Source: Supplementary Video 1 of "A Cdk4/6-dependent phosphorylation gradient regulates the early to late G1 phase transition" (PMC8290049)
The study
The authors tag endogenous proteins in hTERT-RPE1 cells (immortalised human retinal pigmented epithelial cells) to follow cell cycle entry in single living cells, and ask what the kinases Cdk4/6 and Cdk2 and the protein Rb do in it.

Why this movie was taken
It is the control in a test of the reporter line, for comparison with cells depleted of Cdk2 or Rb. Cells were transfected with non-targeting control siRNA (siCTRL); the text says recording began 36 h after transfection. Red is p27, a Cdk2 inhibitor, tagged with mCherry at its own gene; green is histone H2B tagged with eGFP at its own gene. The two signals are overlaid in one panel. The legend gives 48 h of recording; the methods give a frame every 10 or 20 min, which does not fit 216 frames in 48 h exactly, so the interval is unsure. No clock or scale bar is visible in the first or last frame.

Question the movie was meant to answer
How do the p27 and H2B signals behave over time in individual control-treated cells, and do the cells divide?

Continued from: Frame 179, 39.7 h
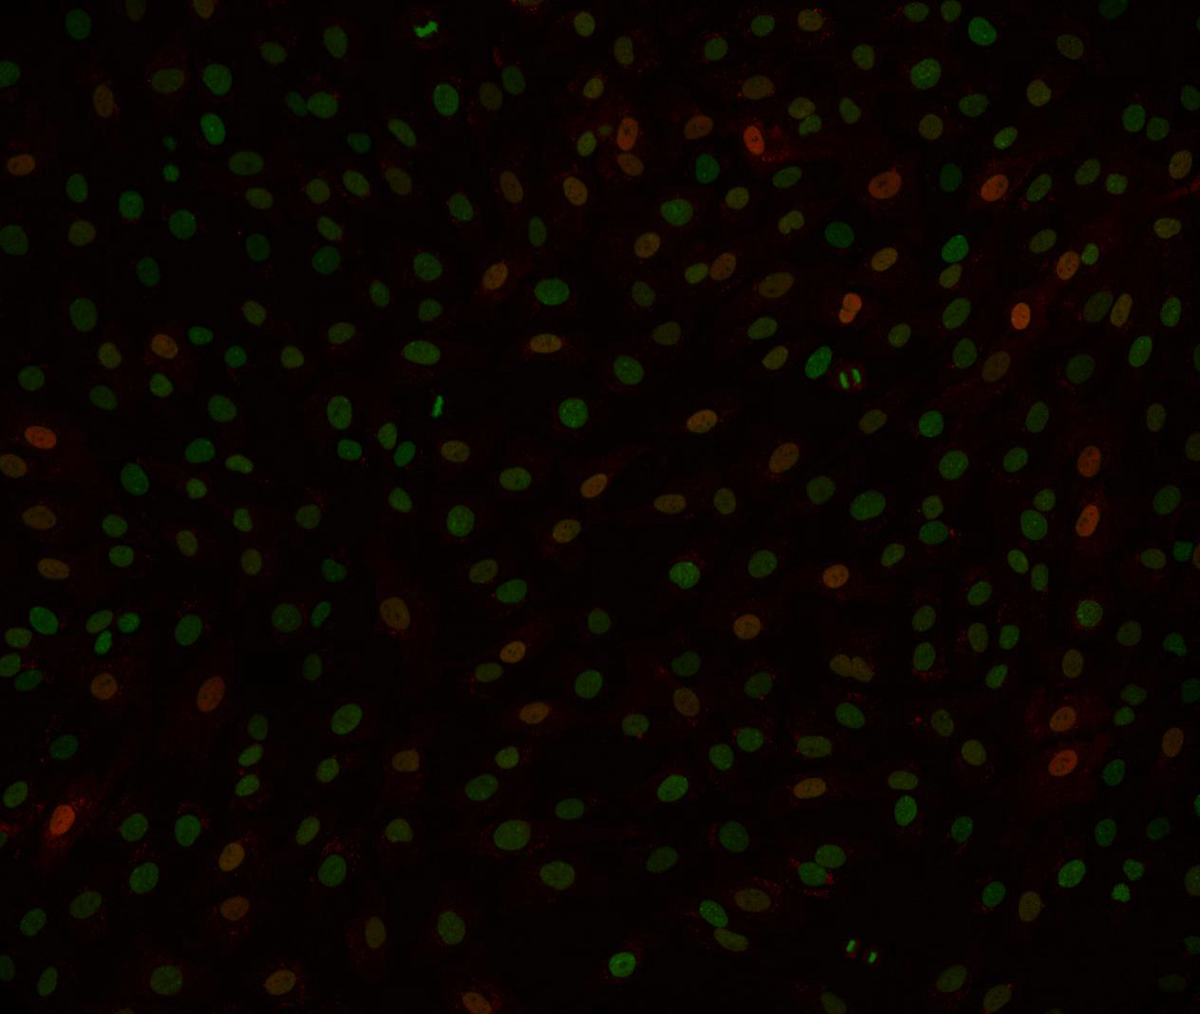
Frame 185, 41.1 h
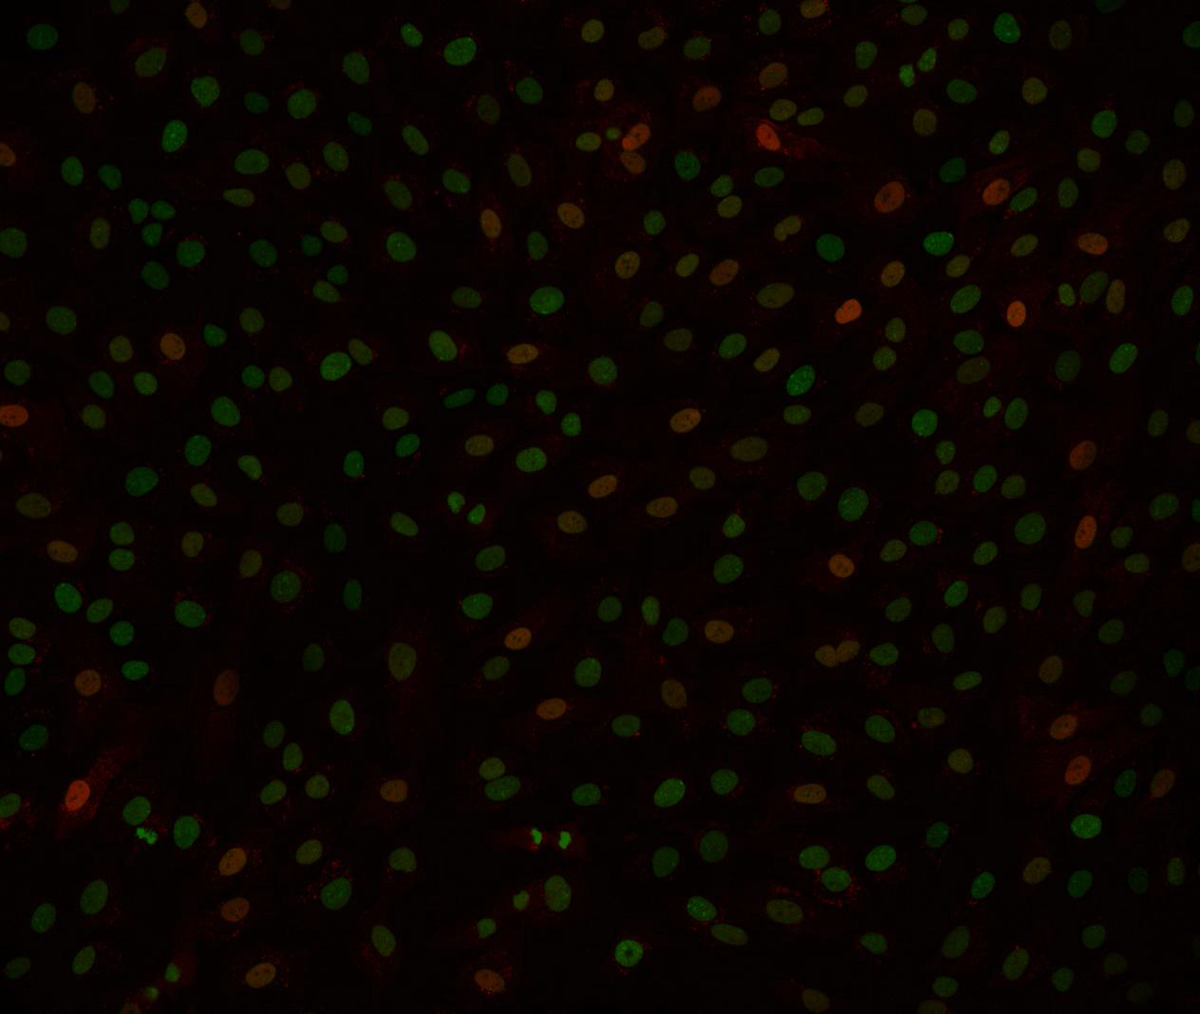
The G2 pool is still emptying into mitosis, with about fifteen cells dividing in 1.4 h. One central, H2B-bright nucleus condenses at 40.0 h, forms a plate at 40.2 h and becomes two small daughters by 40.4 h. A neighbour below it forms a prometaphase ring at 40.6 h and reaches anaphase at 40.9 h, so chromosome alignment is again followed promptly by separation. An H2B-bright cell at the bottom edge differs: from about 39.7 h its nucleus has a dark centre, but it keeps a smooth outline and a full size, so it is probably in late G2 or early prophase and not yet in prometaphase.

Near the bottom, three cells divide with diffuse mCherry around their chromatin. At least one came from a large nucleus with modest p27, so residual p27 released at envelope breakdown remains plausible.

The cell left of centre that was losing p27 has continued to do so without dividing, and H2B now dominates its nucleus, which has also enlarged. This sustained fall makes a brief focus shift less likely and fits progress toward S phase. The most p27-rich cells remain undivided.

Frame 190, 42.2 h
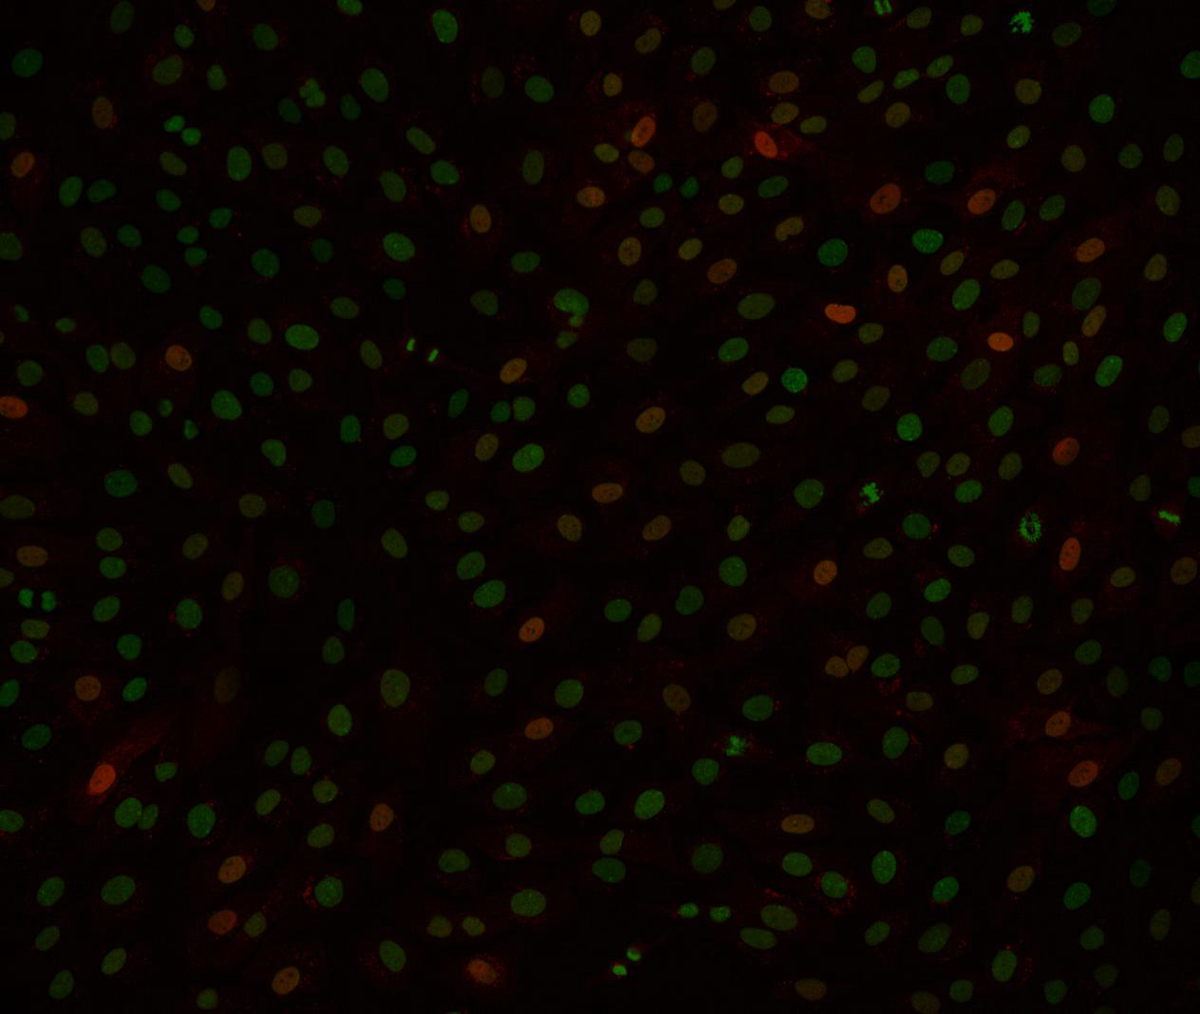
The bottom-edge cell with the dark-centred nucleus now divides, and its time in mitosis is ordinary. Its nucleus keeps a smooth outline and full size until about 41.7 h, is a compact metaphase plate at 42.0 h and has separated by 42.2 h. The wait of about two hours therefore came before chromatin condensation, in late G2 or early prophase, and the spindle stage was as quick as in its neighbours. The dark centre may be a large nucleolus or a fold in the nucleus.

The G2 pool otherwise keeps emptying, with a local burst at upper left around 41.5-41.7 h. Near the top centre, an H2B-bright, p27-poor nucleus goes from interphase at 41.1 h to a plate at 41.3 h, separates at 41.5 h, and leaves two small nuclei that remain p27-poor at 42.2 h. Two large H2B-bright cells at right have newly condensed at 42.2 h, one as a prometaphase ring.

Most strongly p27-rich cells remain undivided, consistent with G0/G1. One p27-positive nucleus at lower left dims in H2B too, so focus or flattening may explain it better than selective p27 destruction.

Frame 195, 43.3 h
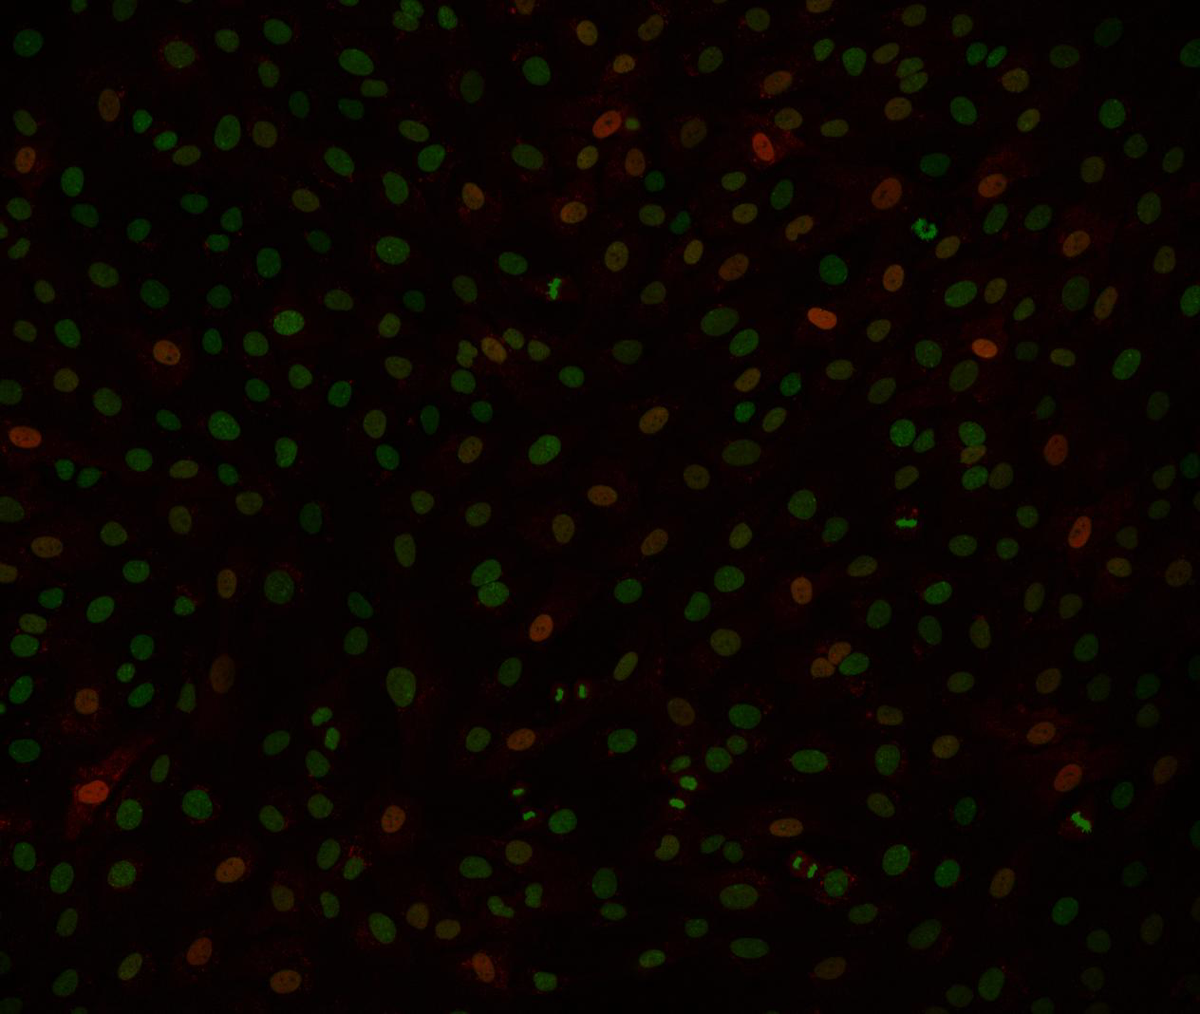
Mitosis keeps drawing on the G2 pool, and the two right-hand cells that had just condensed at 42.2 h have already divided. Both, including the one with a prometaphase ring, show separated chromatin by 42.4 h, so alignment and anaphase onset fit within about one frame and the spindle checkpoint is probably satisfied quickly. A nearby H2B-bright cell goes from a speckled nucleus at 42.2 h to a plate at 42.4 h and daughters at 42.6 h; these remain p27-poor at 43.3 h. Near the upper centre, a large nucleus that overlapped smaller neighbours rounds and condenses at 43.1 h, then aligns at 43.3 h. Several anaphase pairs now lie in the lower half.

At lower right, a metaphase cell that probably came from an H2B-bright, p27-poor nucleus also carries diffuse mCherry. This weakens my earlier use of that haze as evidence for released p27; rounding may concentrate background.

The most p27-rich cells remain undivided.

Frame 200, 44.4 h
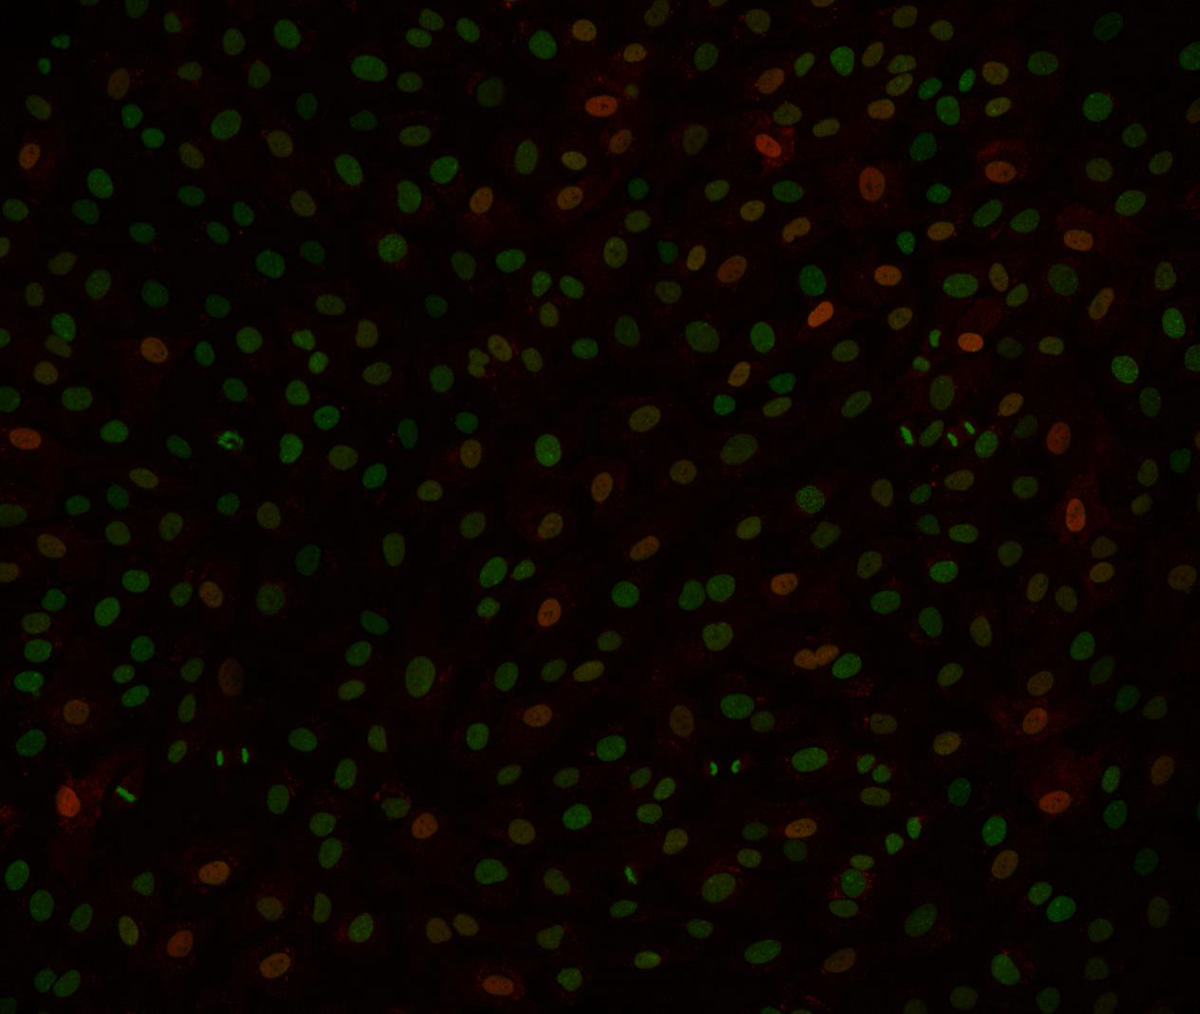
The lower-left cells now feed a local run of mitoses, one after another, and all four come from H2B-bright, p27-poor nuclei. The first is at metaphase by 43.5 h and has separated its chromatin by 43.8 h. A neighbour still has a smooth interphase nucleus at 44.0 h, has an open ring of condensed chromosomes at 44.2 h, probably prometaphase, and is well separated at 44.4 h. Beside the strongly p27-rich cell, another goes from interphase to a metaphase plate between 44.2 and 44.4 h, while a fourth, farther up, forms a prometaphase ring.

Passing from an intact nucleus to separated sisters in two labelled steps, about 27 min, with alignment falling between frames, would be brisk for RPE1 cells. A 20 min interval is also plausible, so my earlier mitotic durations may be too short.

Of two touching central nuclei, only one divides (plate at 43.8 h, daughters by 44.2 h), so adjacent cells need not be synchronised. Its daughters remain p27-poor. The p27-rich cells neither divide nor clearly lose p27.

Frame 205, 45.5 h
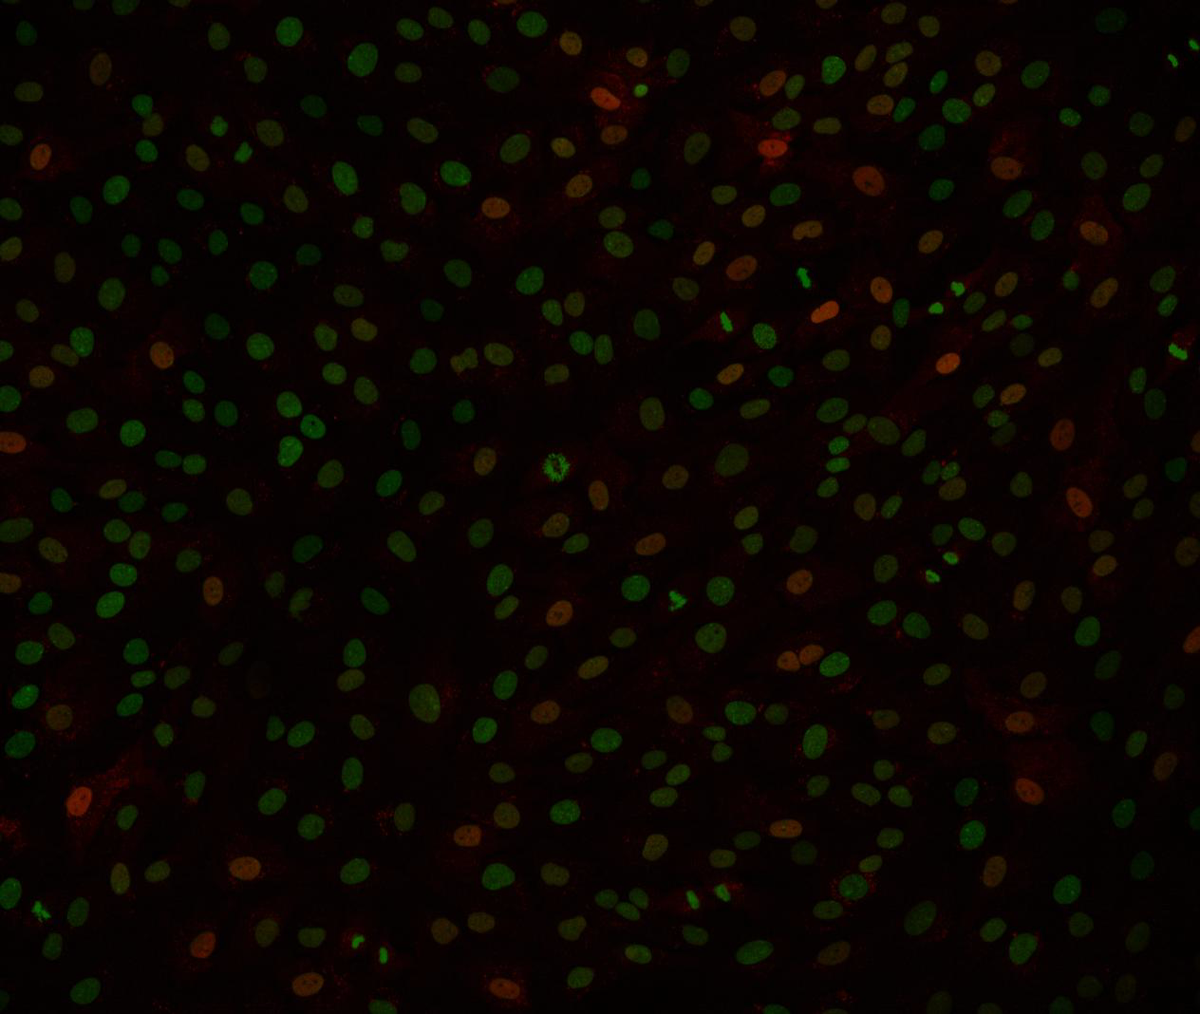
Mitosis remains brisk in the G2 pool: nearly twenty cells divide or enter division in about an hour. In the right half, two H2B-bright, p27-poor nuclei with speckled chromatin are still interphase-like at 44.4 h, have metaphase plates at 44.7 h, separate by 44.9 h and leave small daughters by 45.1 h. The speckling probably marks late G2 or early prophase chromatin. Repeated jumps from nucleus to plate in one step suggest either rapid alignment or a longer true frame interval.

At upper right, a large nucleus with dim H2B forms a plate at 45.1 h and separates at 45.3 h. Its nuclear p27 is barely above the signal in the surrounding cytoplasm, so its tint comes mainly from weak H2B and it is not a clear case of division with residual p27. Its large size without bright H2B also shows that brightness is an imperfect guide to phase. The mCherry haze is still ambiguous: one plate at 45.5 h has almost none, while another from an H2B-bright, p27-poor nucleus at the right edge has plenty.

Newborn daughters remain p27-poor, and the most p27-rich cells stay undivided.

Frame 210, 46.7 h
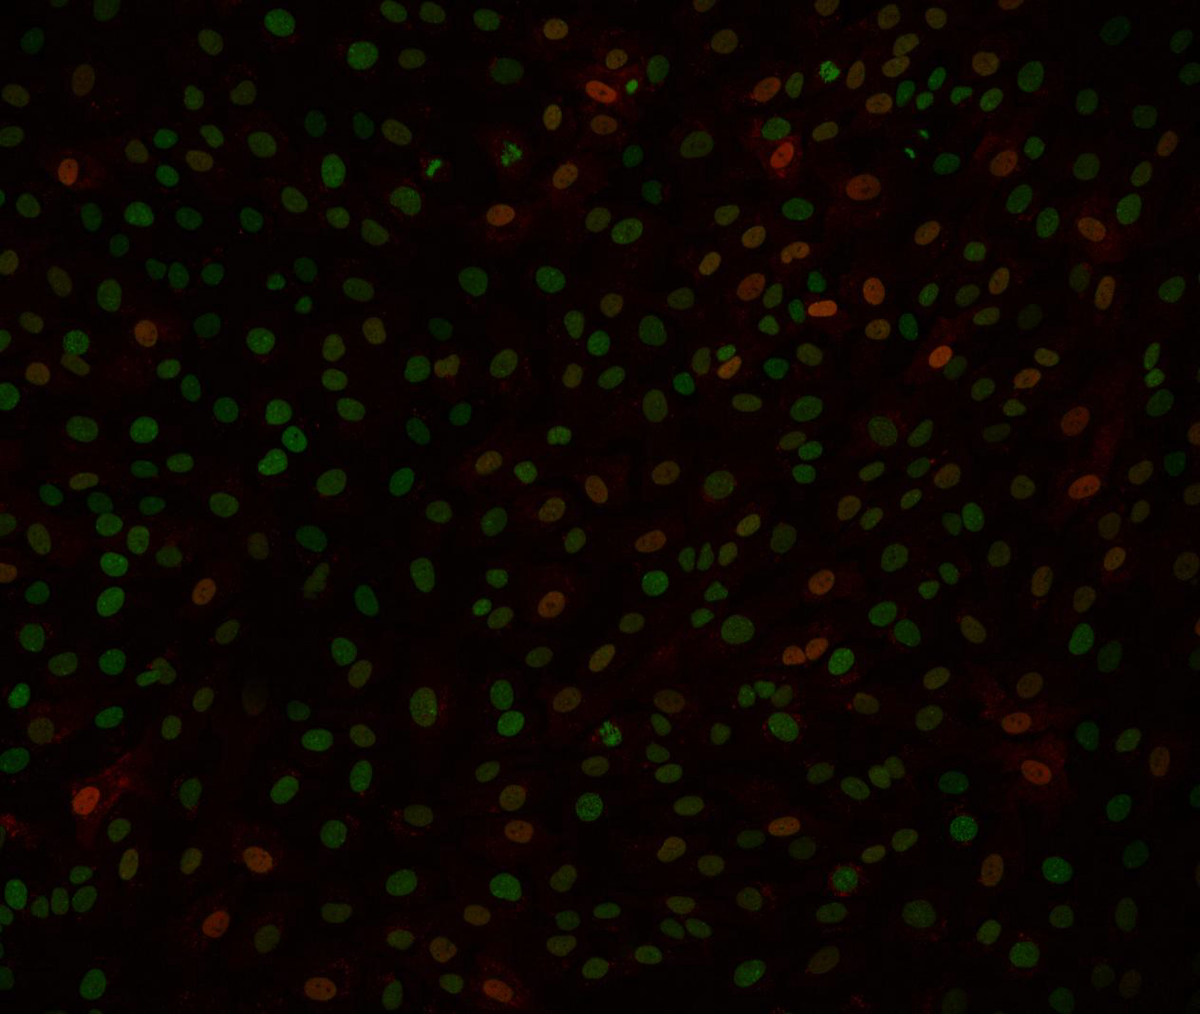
The G2 pool keeps emptying into mitosis, and neighbouring central cells show that the timing is set cell by cell. Three H2B-bright, p27-poor cells lie side by side. The middle one, condensed at 45.5 h, separates its chromatin by 45.8 h. Its right-hand neighbour is still interphase then, condenses at 46.0 h and separates at 46.2 h, while the left one remains in interphase at 46.7 h. Just below, another nucleus goes from interphase at 45.8 h to a plate at 46.0 h, anaphase at 46.2 h and small daughters by 46.4 h.

A prometaphase ring at 45.5 h reaches anaphase in one step, so its kinetochores probably attach and satisfy the checkpoint promptly. Its daughters move apart and remain p27-poor at 46.7 h, about 50 min after anaphase. Entry continues, with newly condensed chromatin near the top and lower centre at 46.7 h.

The most p27-rich cells still neither divide nor clearly lose p27, including a touching pair right of centre, probably held in G0/G1.

